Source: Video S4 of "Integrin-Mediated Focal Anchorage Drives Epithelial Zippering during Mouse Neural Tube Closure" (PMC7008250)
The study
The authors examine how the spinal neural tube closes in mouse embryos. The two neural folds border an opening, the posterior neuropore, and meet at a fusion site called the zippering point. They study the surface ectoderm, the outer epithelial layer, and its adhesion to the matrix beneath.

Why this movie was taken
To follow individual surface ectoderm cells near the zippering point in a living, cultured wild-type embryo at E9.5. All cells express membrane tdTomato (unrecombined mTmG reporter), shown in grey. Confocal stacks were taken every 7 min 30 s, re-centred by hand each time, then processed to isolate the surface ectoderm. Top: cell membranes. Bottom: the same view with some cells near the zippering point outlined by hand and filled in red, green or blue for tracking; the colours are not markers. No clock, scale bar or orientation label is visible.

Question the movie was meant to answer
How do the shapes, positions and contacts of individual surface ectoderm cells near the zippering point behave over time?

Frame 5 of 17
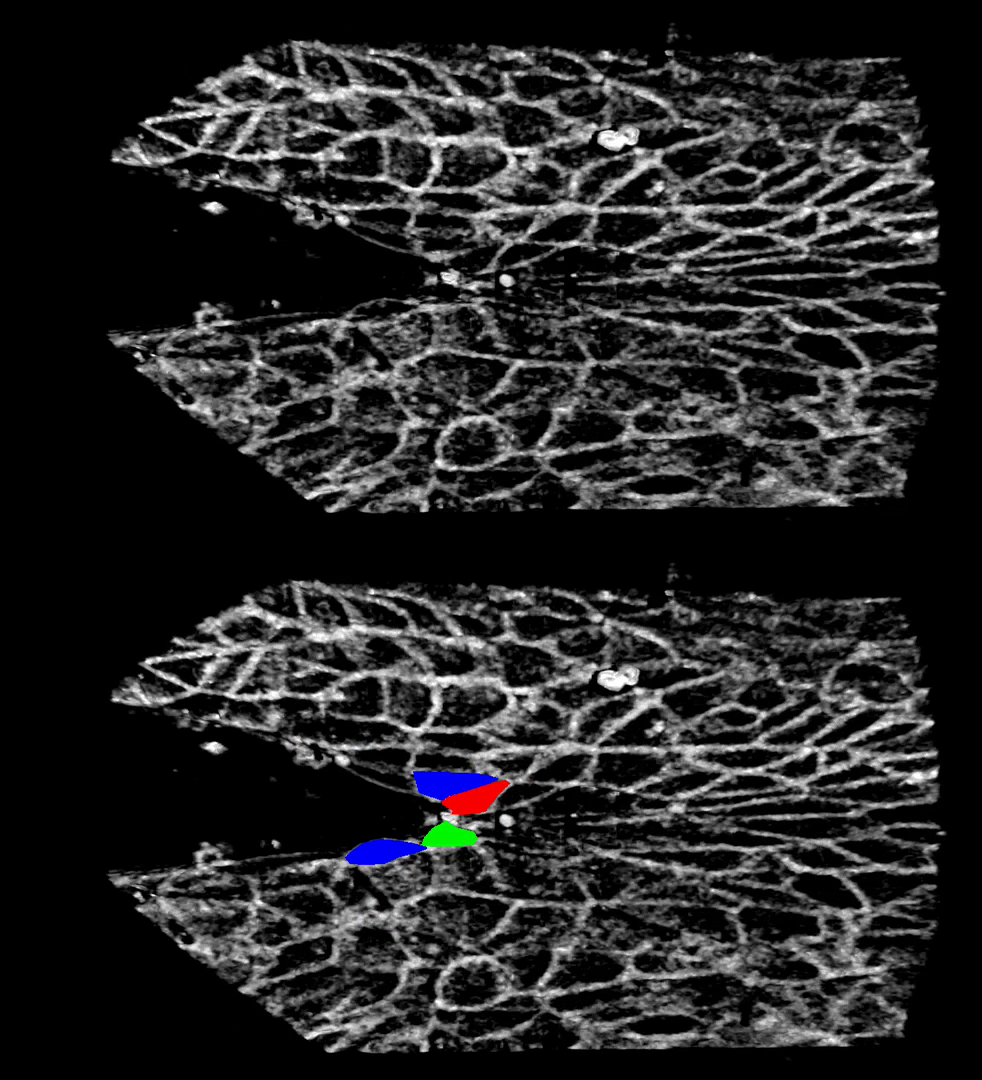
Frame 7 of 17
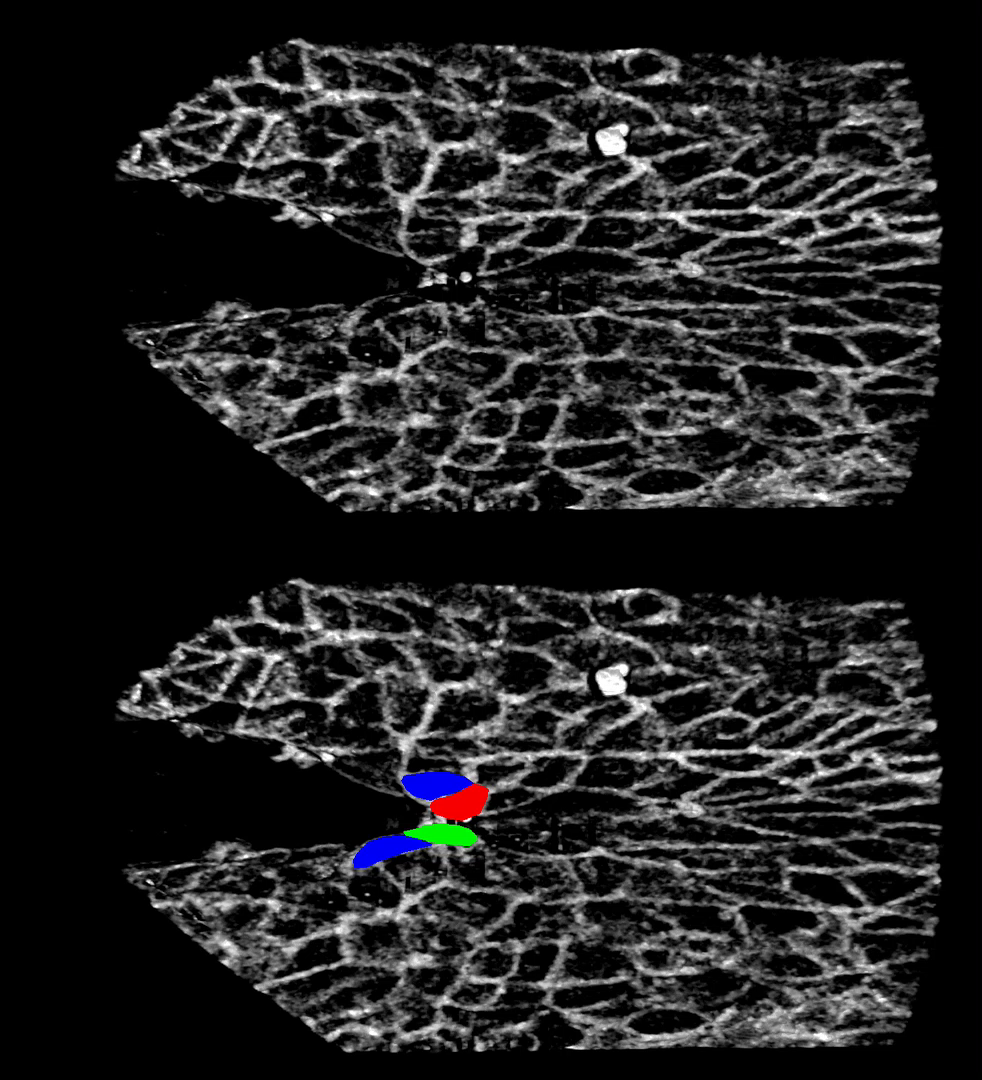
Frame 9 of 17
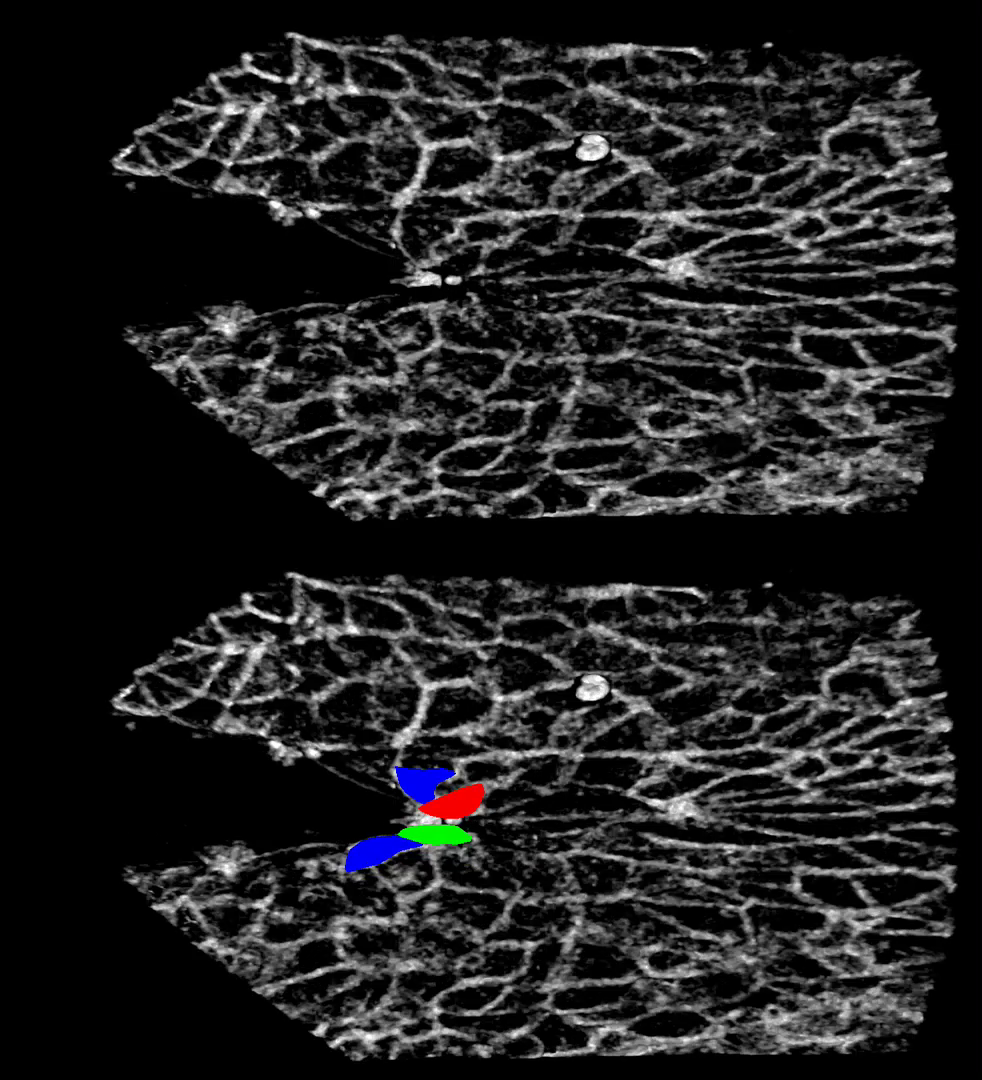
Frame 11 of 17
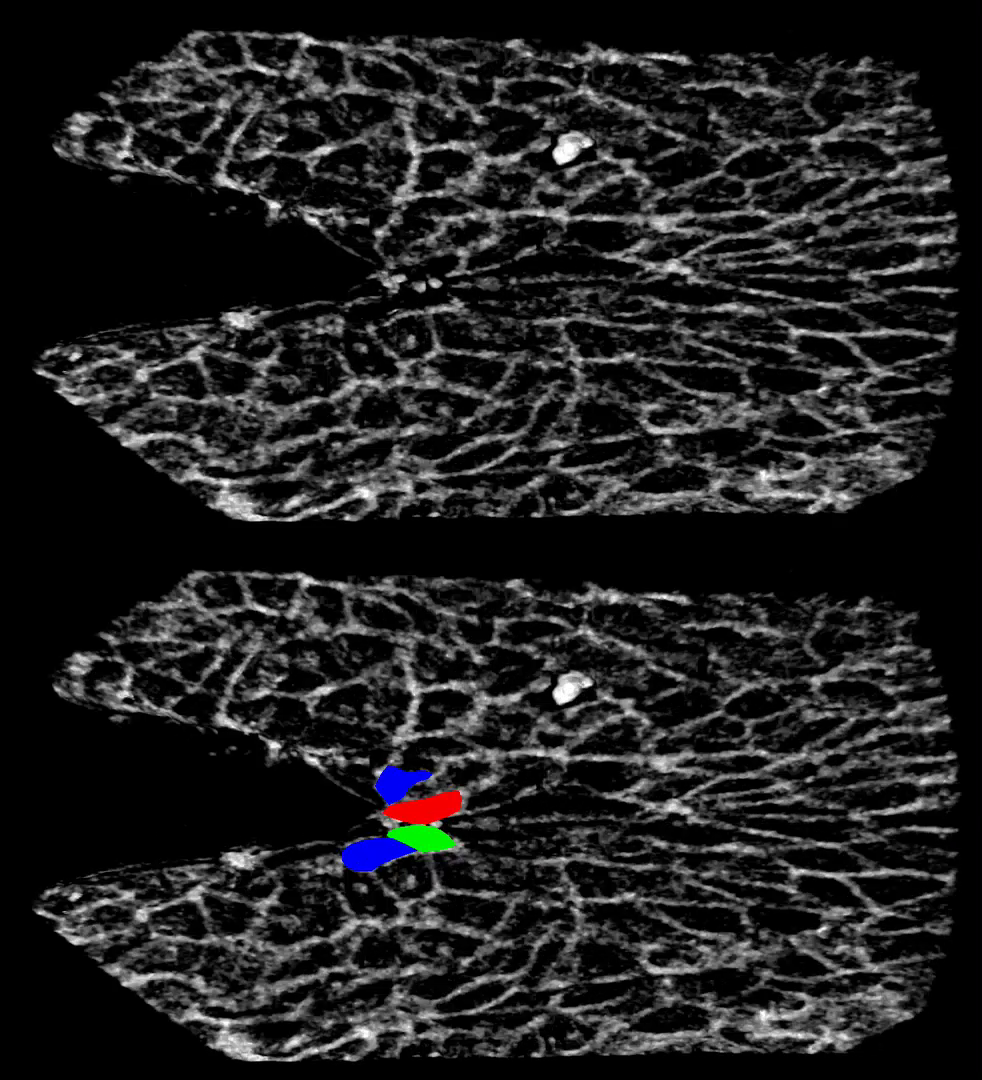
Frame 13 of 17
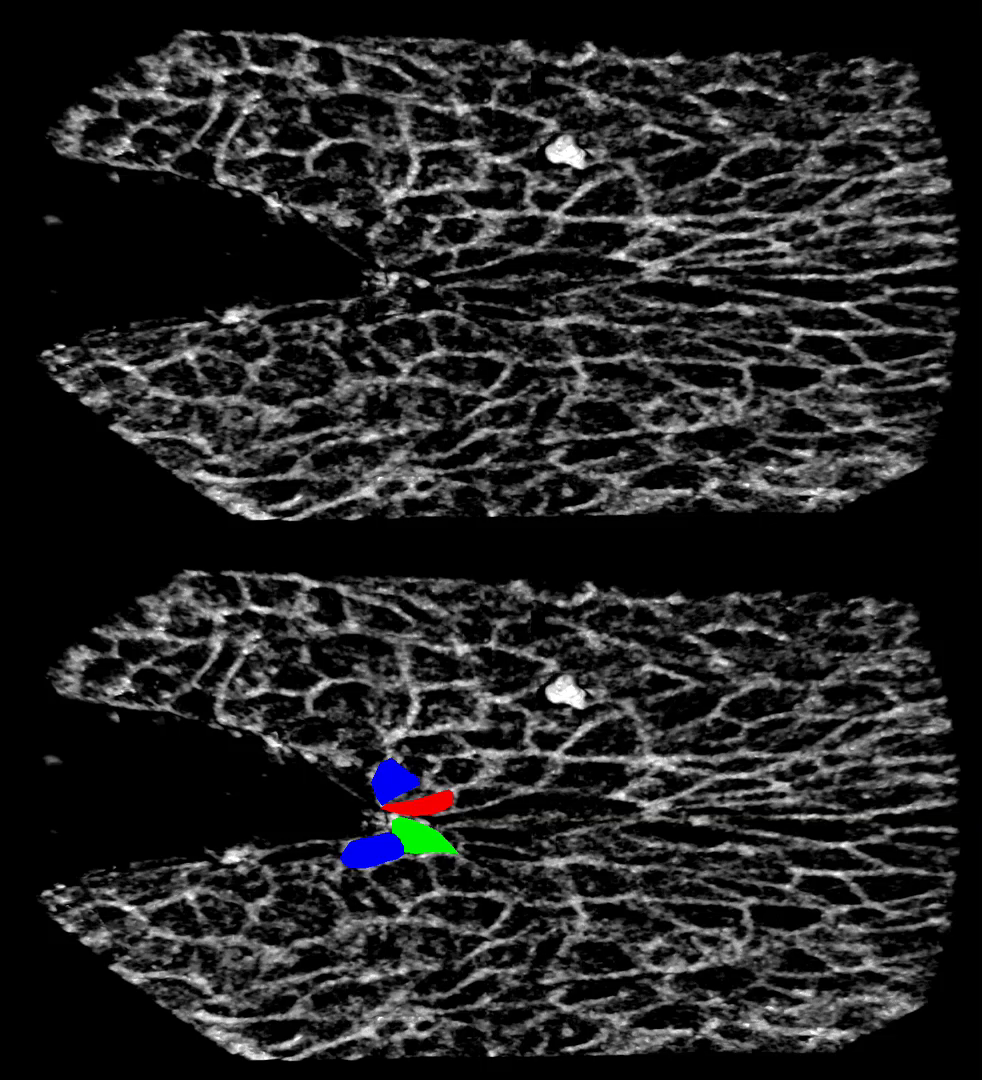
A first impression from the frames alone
The two folds join the moving zipper in different ways: one pair travels with it, the other is passed by it. The frames show the first-fold leader and follower both keeping narrow ends at the apex as it moves tailward. On the second fold the apex moves from the leader to the follower, leaving the leader just behind but still touching the focus. All four cells end crowded around one attachment, like a half-rosette. Border-cell anchorage at this site is known from other work, but left-right difference in cell turnover is not explained by the background. I infer that one fold's ectoderm may slide along the other, or that cells attach and release at different times on the two sides. Persistent contact also argues against a simple zip in which each cell pair passes the apex in turn.

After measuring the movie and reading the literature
One neural fold slips tailward past the other
In one of five live-imaged mouse embryos, the outer cell layer of one neural fold moved tailward past the other for about 90 minutes, so the closing point overtook the tracked cells on one side faster, though the leading cells on both sides ended up level.

Not tested: unprojected stacks, anatomical side, perturbation, and a refit of three comparison movies whose midlines I placed too low. Figure S5G, said to show this embryo, was not available.

The surface ectoderm closes over the spinal cord as cells on two facing folds gather at a moving zippering point, constrict, and are left behind. The first reader suggested that in this embryo one fold's cells travel with the point while the other's are passed by it.

A difference between folds is real in the pixels of this one movie. From frame 5 to 17, both upper cells moved 66-68 px tailward, while the two lower cells moved 41 and 15 px. Whether the upper pair 'travels with' the point depends on what is called the point. Against the edge of the gap it does, and the lower pair is passed. Against the bright attachment focus, all four cells are passed, the lower pair about two to three times more. Either way the leading cells, 20 px out of register at frame 5, end 2 px apart, and all four crowd the focus. My numerical contact test cannot add much for the leaders, because the focus was defined between them.

Unlabelled tissue shows the same difference. The upper rim moves 57-71 px and the lower rim 5-15 px, with an abrupt change at the midline near the point. A step of 33 +/- 3 px in frames 5-11 and 12 +/- 2 px in frames 11-17 survives removal of smooth trends. Relative movement of the folds therefore accounts for most of the observation. It does not account for all: the lower leader also moves about 36 px relative to its own fold. Different attachment schedules are unproven, not excluded.

The cause of the slip is untested. The embryo was re-centred by hand before every stack, and frames 1-5 show an opposite raw shift with large opposing movements, so posture or surface extraction may contribute much. None of four other wild-type movies shows a clear sustained slip. One has a brief, occluded step; mmc5 is the only sound null.

The paper already reports that cells join in turn, that about seven share the focus, and that they exit rostrally, so shared contact does not argue against sequential passage. I found no fold-to-fold comparison there, in the protocol, or in a later zippering study that averages left and right cells.

Verdict: a fold difference in 1 of 5 embryos, with an uncertain cause; 'two ways of joining' goes beyond the evidence.

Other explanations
1. Posture, tilt or surface-extraction error produces essentially all of the asymmetry, about 28%. For: manual re-centring, large opposing y shifts and opposite raw x difference in frames 1-5, no sustained repeat. Against: smooth tilt predicts a graded change, but a step survives an affine plus symmetric fit, and it is confined near the apex. Needs unprojected stacks.

2. Cells on the two folds attach and release on different schedules (the reader's cell-level alternative), about 10%. For: upper pair keeps pace with the gap edge while the lower pair is passed; the green cell moves relative to its fold. Against: leaders end level, all four cells crowd the focus, and no release is visible. My contact measure is too circular to exclude it.

3. Outlining or cell-choice error alone, about 2%. For: hand outlines, and unlabelled rim membrane further tailward on the upper fold. Against: unlabelled tissue shows the same difference.

A consistent anatomical left-right difference is unsupported: orientation is unlabelled and there is no sustained repeat.

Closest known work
Nearest: PMC7008250 (opened, source). Same: sequential junction shortening, about seven cells sharing the focus, rostral exit. Left as new: only the difference in tailward movement between the two folds, in 1 embryo.

PMC7614165 (opened by search terms): same group's protocol; same sequence, left and right cells measured, embryo displacement and 3D drift correction warned of. No slip in passages returned.

PMC13754217 (opened by search terms): mouse spinal zippering and CFL1; cells numbered in left/right pairs and averaged. No slip in passages returned.

PMC6069860 (opened by search terms): hindbrain cells gather at the closing point, stay for hours, then are released. Same gather and dwell; different site, sides not compared in passages returned.

PMC8126771 (opened by search terms): asymmetric closure, but rostral versus caudal (abstract).

Hashimoto et al. 2015 (ascidian): known only from the source paper's citation, not opened.

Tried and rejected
Automatic gap-tip detection failed outright; in a check the maximum was erratic and only the p90 edge was usable, with outliers. The focus measure is partly circular for the red and green cells. First multi-movie flow run returned nothing; rerun at half resolution and fitted, with midlines later found misplaced in three movies. In-plane rotation alone was rejected because the x shear lacks a matching y gradient. Dwell time could not be measured reliably. Eight searches found no report of fold-to-fold slip; several opened papers were read only around search terms, so absence is not proof.

